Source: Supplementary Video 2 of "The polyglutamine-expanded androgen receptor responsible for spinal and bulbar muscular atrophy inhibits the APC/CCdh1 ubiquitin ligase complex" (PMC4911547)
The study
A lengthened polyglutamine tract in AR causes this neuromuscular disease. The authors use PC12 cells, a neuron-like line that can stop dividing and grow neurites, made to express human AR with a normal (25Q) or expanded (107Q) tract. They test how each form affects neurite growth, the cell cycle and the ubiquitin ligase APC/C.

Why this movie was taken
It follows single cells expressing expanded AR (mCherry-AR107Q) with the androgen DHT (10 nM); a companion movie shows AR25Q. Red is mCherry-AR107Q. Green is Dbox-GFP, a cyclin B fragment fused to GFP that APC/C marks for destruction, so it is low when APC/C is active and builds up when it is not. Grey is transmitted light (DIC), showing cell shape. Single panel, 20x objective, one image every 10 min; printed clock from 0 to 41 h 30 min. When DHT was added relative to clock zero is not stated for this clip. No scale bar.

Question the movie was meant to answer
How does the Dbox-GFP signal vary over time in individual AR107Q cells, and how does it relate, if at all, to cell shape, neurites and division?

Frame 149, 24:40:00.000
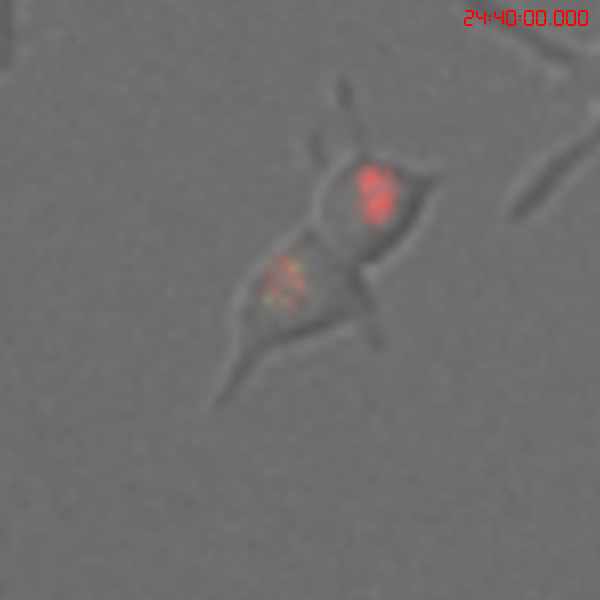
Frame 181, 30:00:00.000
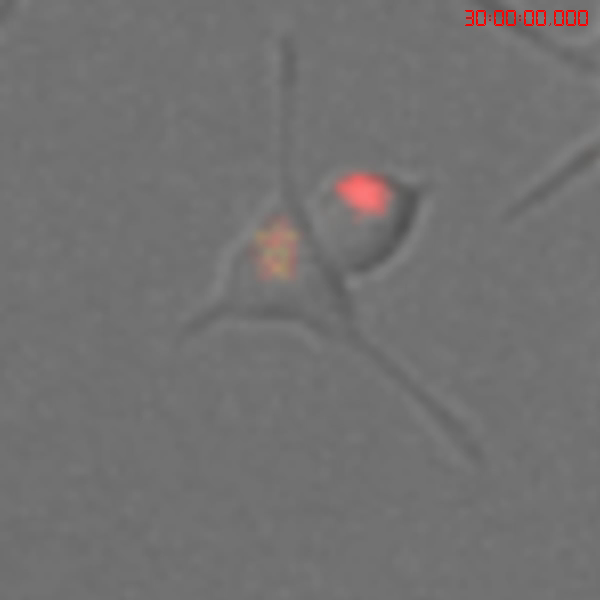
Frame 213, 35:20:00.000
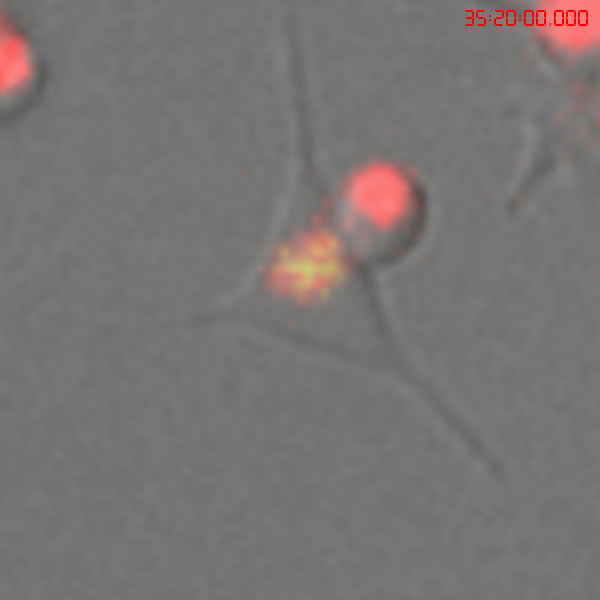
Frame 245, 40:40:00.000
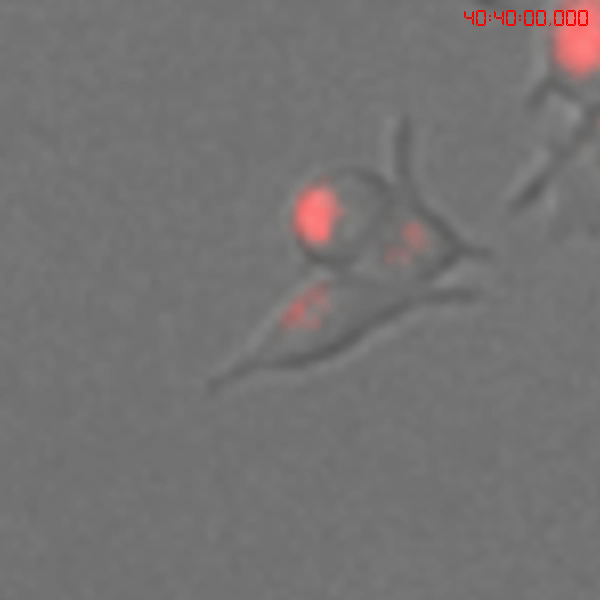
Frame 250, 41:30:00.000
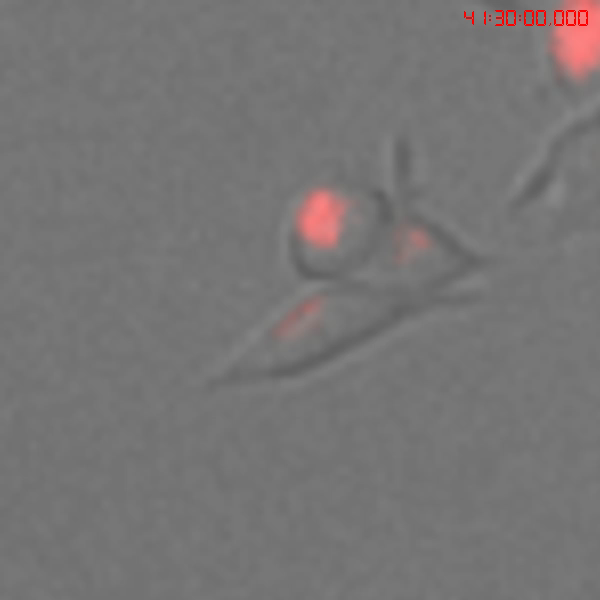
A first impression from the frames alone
Sisters of one division take opposite fates, and the AR107Q-richer one arrests rounded without reporter. Seen: both sisters accumulate AR107Q in parallel until about 19-21 h. One then becomes brighter, rounds from 22:40 and shows no Dbox-GFP or division for the remaining 19 h, while the dimmer one cycles and divides. The brightening is already visible at 21:20, before rounding. Inference: a receptor threshold for toxicity or arrest is possible, but unequal plasmid inheritance, loss of adhesion or death are alternatives. Prolonged absence of reporter fits G1 arrest or loss of expression as well as high APC/C.

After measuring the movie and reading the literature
Twin cells part ways: one rounds, one divides
In the one pair of sister cells that could be followed, the sister with more disease-form androgen receptor signal rounded up and stayed dark for the cell-cycle reporter for 19 hours while the other divided; one pair cannot tell whether receptor amount caused the difference.

What cannot be tested comes first: this is one sister pair, on a clipped and partly saturated 8-bit display, without a death dye or an independent marker of reporter synthesis. Cause and mechanism are therefore open.

Seen: a PC12 cell carrying expanded androgen receptor divides at 06:30-06:50 and its daughters settle side by side. From 22:40 one rounds, draws in its processes and stays a ball for almost 19 h. Its nuclear green never leaves the background range, while the same measure detects its sister. The sister grows long neurites, fills with reporter from about 24 h, retracts and divides at 35:40-36:00. The opposite fates are real.

The receptor part needs correction. The future ball was already brighter from about 15 h, about 1.7-fold over the three hours before rounding, at four thresholds and in fixed discs. At rounding its total red did not rise; its local brightness did, while its sister dimmed. Part of the visible brightening is probably geometry.

Does a threshold explain it? The evidence is mixed. The dividing sister later displayed more red than the ball's pre-rounding median in 29 to 31 of 31 frames, yet divided. Against that, the ball brightened too, haze rose, and the ball was still brighter in 14 of 14 frames at 33-35 h. After division the daughters' red summed to about a fifth of the mother's, so displayed red is not a faithful amount. A simple threshold is disfavoured, not refuted.

The AR25Q movie also contains rounded, mCherry-positive, green-dark cells, so rounding alone is not specific to the expanded receptor; no full pair could be compared there. The second pair in the main movie has matched red and matched state, but for only 5.5 h.

The best guess is one-sister cell-cycle exit under androgen. The source counts about a quarter of AR107Q cells and three quarters of AR25Q cells as reporter-negative after one division. Figure 5E shows this rounded sister, but the text ignores it. Elsewhere, 9 of 64 mitoses gave one arrested and one cycling daughter, and asynchronous daughters are described in fibroblasts and prostate cancer cells. Slow death or loss of adhesion remains possible, though the cell keeps nuclear receptor and does not fragment for 19 h; the source found near-complete viability. Unequal plasmid inheritance is unlikely because the lines are stable.

What is left as new is small: in one pair, the brighter sister was the one that rounded and went dark. It needs many pairs.

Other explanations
1. AR107Q threshold for arrest/toxicity, about 15%. For: B brighter for about 7 h before rounding and never overtaken by A at the same time point (14/14 frames at 33-35.3 h). Against: A's displayed red passes B's pre-rounding median in 29-31 of 31 frames, yet A divides; shared gain/focus weakens this, so a threshold is disfavoured, not refuted. Rounded red cells occur with AR25Q, against AR107Q specificity.
2. Slow dying or detaching cell, about 22%. For: progressive rounding, process loss, lower red after 35 h. Against: no blebbing, fragmentation or loss of nuclear mCherry in 19 h; population viability near 100% (Fig 2C). No death dye.
3. Mitotic arrest, <3%: mitoses here enter with green present (frames 38-39, 215) and B is dark with a compact nuclear patch.
4. Unequal plasmid inheritance, <3%: stable Tet-Off and stable Dbox-GFP lines.
5. Reporter silencing in B, about 5%: not excluded.
6. Optical origin: contributes to the local brightening at rounding (total did not rise); less likely for 15-22 h when both were spread side by side.

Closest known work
Nearest: PMC5364389 (opened, passages): 9 of 64 mitoses (14%) give one arrested and one cycling daughter, 45 both cycle, 10 both arrest; p21-based. Same: one-sister arrest in a clonal line. Differs: no AR, no rounding.
PMC8703172 (opened, passages): asynchronous proliferation-quiescence decisions of daughters, 20-40% of 3T3 cells entering G0, also studied in prostate cancer cells.
PMC4911547 (opened, source): shows this pair in Fig 5E without comment and counts GFP-negative exit.
PMC4182885 (opened, passages): androgen causes G1 arrest through AR, population level.
PMC5442185 (opened, passages): PC12 AR112Q death under DHT by trypan blue at 12 days, no single-cell fate.
PMC10359942 (opened; the passages returned were references only; abstract read).
Left as new: only that, in one AR107Q pair, the brighter sister was the one that rounded and went dark.

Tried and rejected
Splice/duplicate frames: none. Green hidden under saturated red: G-B in B's nucleus averages <1. Threshold dependence of the early ratio: persists at four thresholds and in fixed discs. My own first claim that A simply caught up with B: weakened by fixed-disc measurement, haze and the shared rise, so withdrawn as a refutation. Nuclear compaction: half-maximum area about 1500 at frame 136, about 1100 at 142-148, but 1487 again at 154, so only suggestive. Fusion/binucleation after the first division: one outline at 07:40-10:00, but a dividing line shows at frames 72 and 89 and the cells later differ in reporter; a transient bridge cannot be excluded. Centroid jitter as a viability sign: uninformative. AR25Q red-object survey: no fate-tracked pairs.

